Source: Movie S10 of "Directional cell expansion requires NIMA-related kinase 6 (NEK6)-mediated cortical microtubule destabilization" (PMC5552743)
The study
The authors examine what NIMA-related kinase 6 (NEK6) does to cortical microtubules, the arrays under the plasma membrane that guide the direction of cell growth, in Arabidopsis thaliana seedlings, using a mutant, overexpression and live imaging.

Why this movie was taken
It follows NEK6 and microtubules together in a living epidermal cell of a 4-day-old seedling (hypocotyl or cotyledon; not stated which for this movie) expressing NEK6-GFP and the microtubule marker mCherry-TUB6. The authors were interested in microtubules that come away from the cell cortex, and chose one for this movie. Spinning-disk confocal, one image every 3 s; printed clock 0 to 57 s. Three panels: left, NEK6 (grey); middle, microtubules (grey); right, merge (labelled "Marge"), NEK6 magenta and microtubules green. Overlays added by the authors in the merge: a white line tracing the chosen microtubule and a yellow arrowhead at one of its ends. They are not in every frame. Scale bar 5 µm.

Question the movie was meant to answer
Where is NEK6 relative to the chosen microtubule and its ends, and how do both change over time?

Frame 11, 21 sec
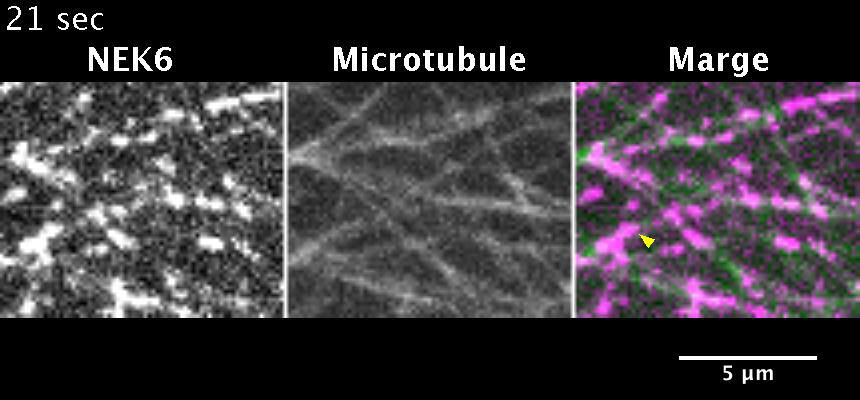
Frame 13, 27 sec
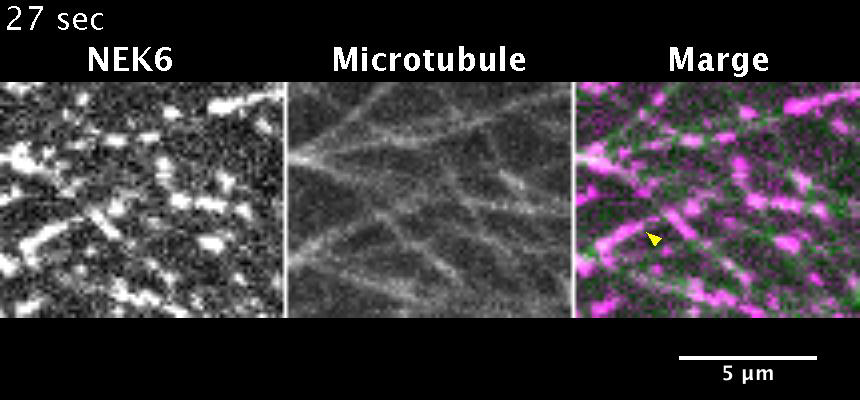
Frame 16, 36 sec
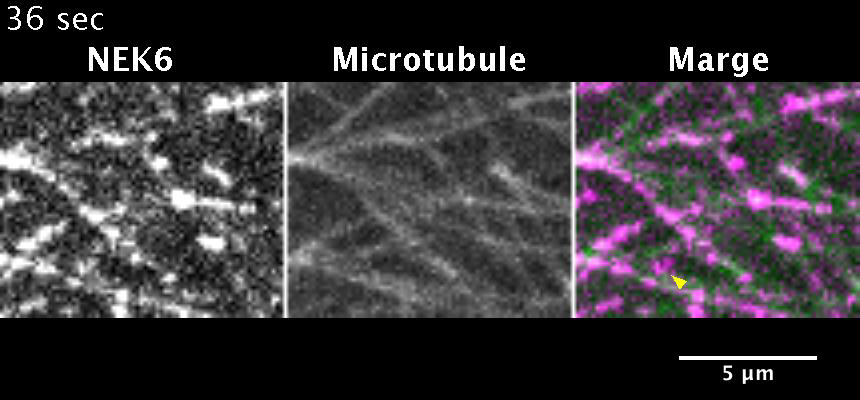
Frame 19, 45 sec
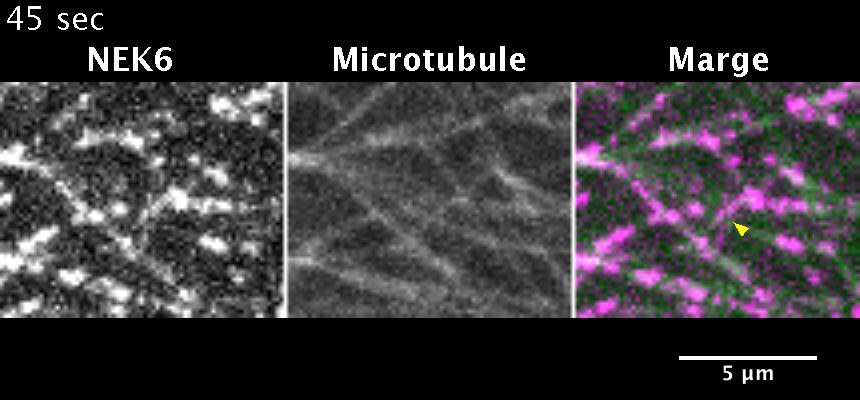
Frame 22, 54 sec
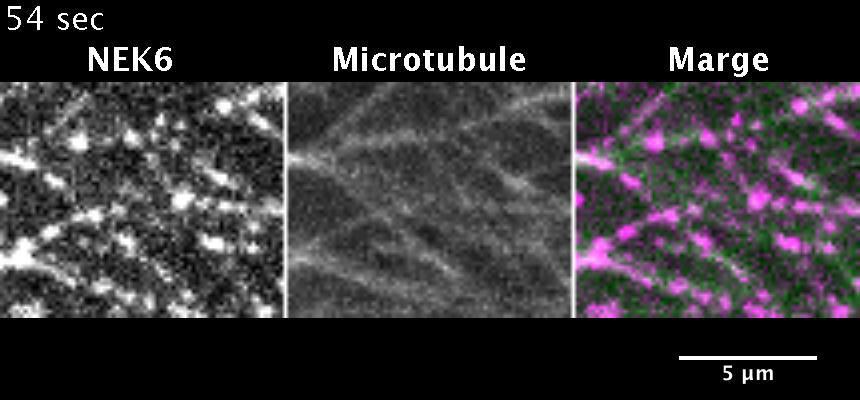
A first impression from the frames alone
The loose end appears to swing at constant radius about a NEK6 cluster, then retreats toward it: a possible hinge. By my approximate reading of the authors' marker, the end stays about 4 µm from this cluster from 27 to 39 s. Its direction from the cluster meanwhile rotates by about 25-30 degrees. The distance then falls to roughly 3.4 µm at 42 s, 1.3 µm at 45 s and about 0.5 µm or less at 48 s. At 42 s a separate NEK6 streak lies close to the line from end to cluster, and at 45 s a thin bent streak reaches the cluster. This geometry fits a stretch of nearly fixed length, pinned at the cluster, that swings first and shortens later. The notes describe the cluster only as the place the end reaches; here it may have been the last cortical anchor all along. A crossing or bundle is an established kind of contact that could hold a filament, but a hinge role for the NEK6 site is inference. The cluster lies roughly half a micrometre off the traced line, and the tubulin between is faint.

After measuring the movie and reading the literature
Loose microtubule swings, but not from NEK6 spot
In one film of a plant cell, a loose microtubule swings sideways and shrinks back past a bright spot of the kinase NEK6, but the filament lies to one side of that spot and its swing fits a holding point over a micrometre further along, so the spot was probably not its hinge.

The tests that would settle a NEK6 hinge, many detaching ends and depth information, cannot be run here. This is one microtubule in one movie, and the one comparable movie, S9, shows no arc.

The first reader's geometry holds. The authors' arrowhead stays 3.7-4.1 µm from the NEK6 cluster between 27 and 39 s while its direction turns 30°, then closes to 0.2 µm at 48 s. But over half the turn is one step, and 7.5% of positions in the field keep as constant a distance (about 1-19% with marker error). In the cluster's favour, it ranks first of 47 NEK6 peaks, though only level with an unrelated one.

I then followed the filament by tubulin alone. It does rotate, from about 28° at 24 s to 41-44° at 39-45 s, so the swing is real. In all five readable frames the best straight line misses the cluster, by 0.94 µm at first and 0.33 µm at the end. Forcing it through the cluster costs 6.7-19.7 units, against at most 1.4 for 32 synthetic lines truly drawn through it. In a second control 47 of 48 synthetic lines were placed within 0.24 µm; one failed. A fixed point 1.2-1.6 µm further along fits 33-45 s with no loss, whereas the cluster ranks 401 of 918. The reader named a better pivot elsewhere as a refutation.

Several measurements are less kind. Three frames are ambiguous because another filament lies on the old path. Tubulin beyond the cluster at 39-42 s is weak, and it has not clearly gone when the arrowhead arrives. At 45 s tubulin seems to remain below the arrowhead. Curved filaments were not tested, so a late catch at the cluster remains possible.

The best account is a partly detached microtubule that swings about a hold further along, then shrinks back past a NEK6-rich crossing. The swing and the miss are seen; what holds the filament is untested.

The paper shows the event in Fig. 5m only as NEK6 on a shrinking end. It proposes trapping at crossovers in nek6-1 and finds detachment frequency unchanged there, and it places NEK6 at crossovers anyway (Fig. 8b and its text). Swinging of a partly detached end in wild-type Arabidopsis is described in PMC4715342. What is left as new is one rough pivot position.

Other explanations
1. The NEK6 cluster is the fixed hinge. For: near-constant marker distance at 27-36 s; final marker position. Against: 5 of 5 readable frames miss it; pivot scan rank 401 of 918; radius not specific. Probability 0.05.
2. The filament is caught at the cluster only late, from about 39 s. For: the miss shrinks to 0.33-0.45 µm, near the optical limit, a curved filament was not tested, and a thin bent NEK6 streak reaches the cluster at 45 s. Against: forcing a straight line through it still costs 6.7-8.7 units against at most 1.4 in the control. Probability 0.12.
3. Tracking artefact: hand-placed arrowheads join different objects (steps of 1.22 and 2.25 µm), and the early and late tubulin lines are different filaments. For: a stationary filament on the old path; persisting tubulin below the marker at 45 s. Against: the 24 s line matches the authors' trace, and an intermediate position appears at 36 s. Probability 0.08.

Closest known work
PMC4715342 (opened, passages): nearest. Wild-type Arabidopsis, 'partial detachment and swinging of the growing end as it grows across other MTs', then bending. Same: a detached stretch swings in the cortex. Differs: growing end, no NEK6, no pivot located.
PMC5552743 (source, opened, passages): same event; trapping at crossovers; no NEK6 hinge.
PMC13714603 (opened, passages; plant NEK family): nothing found on pivots or anchors.
PMC5997327 (abstract only): CLASP tethers endoplasmic microtubules to the cortex.
PMC8211667, PMC10095962 (abstracts only): katanin at nucleation sites and crossings.
Left as new: only a rough pivot position for one microtubule.

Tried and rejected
Not possible here: many detaching ends with randomised pivots, NEK6 pivots in nek6-1 mutants, depth or TIRF images of cortical contact. Curved-filament fits were not made.
Angle-time maps about the cluster gave no ray sweeping through it. A first least-squares pivot was unstable when all seven frames were pooled, from (154,122) to (205,79); the direct scan replaced it and gives a broad strip along the filament, not a sharp point. My earlier statement that tubulin beyond the cluster is gone at 45-48 s was withdrawn: with a sideways shift allowed, 9.5 and 8.1 remain. Drift and channel offset rejected.

